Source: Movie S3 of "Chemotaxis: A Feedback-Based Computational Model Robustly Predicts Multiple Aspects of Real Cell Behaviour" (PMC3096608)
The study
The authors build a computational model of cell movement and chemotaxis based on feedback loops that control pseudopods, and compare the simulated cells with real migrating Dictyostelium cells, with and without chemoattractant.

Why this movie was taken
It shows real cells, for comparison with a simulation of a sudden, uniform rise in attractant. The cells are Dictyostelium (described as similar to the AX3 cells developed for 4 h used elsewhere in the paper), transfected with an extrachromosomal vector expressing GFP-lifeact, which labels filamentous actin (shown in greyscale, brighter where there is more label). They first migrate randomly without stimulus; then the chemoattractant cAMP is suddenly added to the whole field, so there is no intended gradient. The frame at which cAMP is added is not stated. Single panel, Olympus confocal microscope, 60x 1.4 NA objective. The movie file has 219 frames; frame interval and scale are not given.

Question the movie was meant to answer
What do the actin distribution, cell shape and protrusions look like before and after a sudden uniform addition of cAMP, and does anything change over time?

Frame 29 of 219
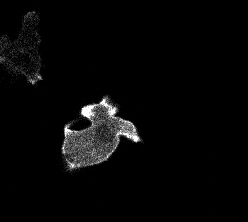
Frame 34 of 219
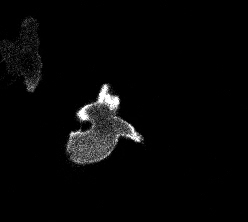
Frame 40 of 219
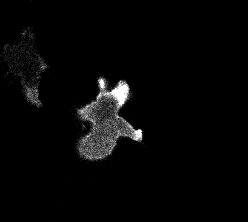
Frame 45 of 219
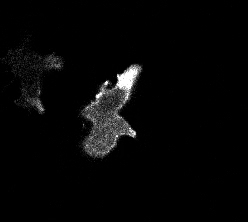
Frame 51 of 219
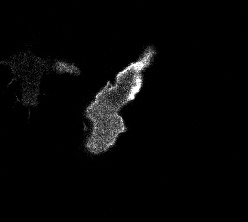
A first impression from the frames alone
A fine thread stays almost fixed on the substrate while the cell slides past. My notes said the strand across the pocket broke and almost vanished. The sheets instead show a faint thread in nearly the same place from about frame 35 to frame 70, often apparently separate from the body, while the cell's front and rear move on. It looks like a substrate-anchored retraction fibre, or a shed fragment that keeps actin label long after most pseudopods have turned over. At frame 64 it resembles a whisker touching the flank. Its link to the strand of frame 29 is inference.

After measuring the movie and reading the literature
Short actin thread stays put as amoeba leaves
In one crawling amoeba, a hair-thin actin-labelled thread keeps its outer tip at one spot beside the flank for over 20 movie frames while the body moves on, and is most probably an ordinary retraction fibre still joined to the cell, though a filopodium is not excluded.

This report rests on one thread, on one cell, in one movie. Attachment to the glass and continuity outside the optical section could not be tested.

While crawling, the bright cell held two lobes around a pocket on its left side. Near frame 34 a thin actin-labelled strand bridged the pocket; over frames 37-39 its links thinned as the lobes parted, and a short thread remained. The first reader was right that it is there and nearly fixed. Its outer tip stayed at about (82.7, 122.4) px, SD 0.6 and 1.4, in frames 37-58, while the centroid travelled about 34 px. Its ridge signal exceeds the rest of the rear perimeter in most frames, with 34, 44-46 and 48 equivocal, and is absent at 72. It crosses a compression keyframe at 49 and vanishes before the next at 73.

The details change the meaning. Before about frame 36 the spike moved with the cell. Later its long axis swung from nearly along the flank to nearly across it, with visible contact from 56 to 70. In the apparently detached period the brightest path from thread to body never fell below 10 grey levels, against at most 3 from control points. The controls were dark background and the pocket gathers blur, so this supports continuity without proving it.

Three measurements go against a substrate-anchored fibre. The nearest cell edge, the pocket floor, was itself stationary at x = 92-93. The two threads on the dim neighbour, which I first took as repeats, extend outward: one from (34,93) to (42,106) and back, one from (72,109) to (74,118), beside a cell that hardly moved. They look like filopodia, so 0 of 2 repeat the behaviour. And a spike was present before the bridge. I therefore put a retraction fibre joined to the cell at about 57%, a filopodium at 30% and a shed fragment at 8%.

At frames 59-60 the image changes in one step, rear cortex/interior from 0.83 to 1.21 with the dim cell fading. This may be cAMP response, focus change or both, so the thread's loss at 71 should not be attributed to cAMP.

Other movies are simulations; the one opened has no threads. The searched text never mentions the thread, but Figure 4E shows it, unlabelled. Retraction fibres and stationary remains of migrating Dictyostelium are described with a membrane-associated marker (PMC12887596). What is left as new is one actin-labelled example with a measured tip: minor, and of a known kind. A membrane dye with z-stack, plus TIRF or reflection imaging, would decide it.

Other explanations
1. Filopodium or microspike, anchored or not, from the flank or ventral surface: about 30% (raised). For: both dim-cell threads extend outward, tip (34,93) at 18 to (42,106) at 23 then back, and (72,109) at 74 to (74,118) at 78; the bright-cell spike precedes the bridge; nearest edge stationary. Against: fixed tip over more than 20 frames while both lobes moved; bridge between lobes.
2. Shed, sealed fragment keeping F-actin: about 8%. For: dark gap and no mask contact in most of frames 42-55. Against: linking signal of 10-21 grey levels, continuity before and contact after.
3. Unrelated short-lived threads: about 3%. Against: frame-by-frame track. Identity across the abrupt step at 59-60 is less secure.
4. Noise or codec ghost: about 2%. Against: null (with equivocal frames listed) and keyframe timing.
Also: the renewed contact at 58-60 may partly be a focus step. Rear cortex/interior ratio goes from 0.83 (59) to 1.21 (60), and the dim-cell mean falls from 4.57 (56) to 3.56 (60); this may be cAMP response, focus change or both.

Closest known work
PMC12887596 (opened), the nearest: Dictyostelium randomly migrating or aggregating on glass form thin retraction fibres with vesicles; under agar, small vesicles at trail ends stay stationary while the cell moves on; free fibres may float off the glass. Same: organism, thin fibres, stationary remains. Different: membrane-associated GFP-CpnE label, longer trails, vesicles (none resolved here).
PMC10983970 (opened, searched passages): actin-dependent PaxillinB puncta at the ventral surface with Lifeact; makes local anchoring plausible but concerns puncta, not threads.
PMC6449030 (opened, searched): nothing on retraction fibres in the passages returned.
PMC2910478 (abstract only): some filopodia are stationary.
What is left as new: one lifeact-labelled thread with a measured fixed tip and swinging axis.

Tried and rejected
Codec ghosting: rejected by keyframe timing. Noise: rejected in most frames by the perimeter null; 34, 44-46 and 48 equivocal singly. Unrelated threads: rejected by tracking. My own earlier claim that the dim cell's threads are sister retraction fibres: withdrawn, because their tips extend outward. Detached fragment: path test against it, not decisive. Link to the frame-29 strand: a spike can be followed from 31-33 into the frame-34 bridge, but frames 29-31 rest on position only. Automated ridge tracking was unreliable at 29-36, so those frames were judged from images. Proximal-end motion after 59 could not be measured independently of the body mask; 'its lower end follows the flank' is by eye.

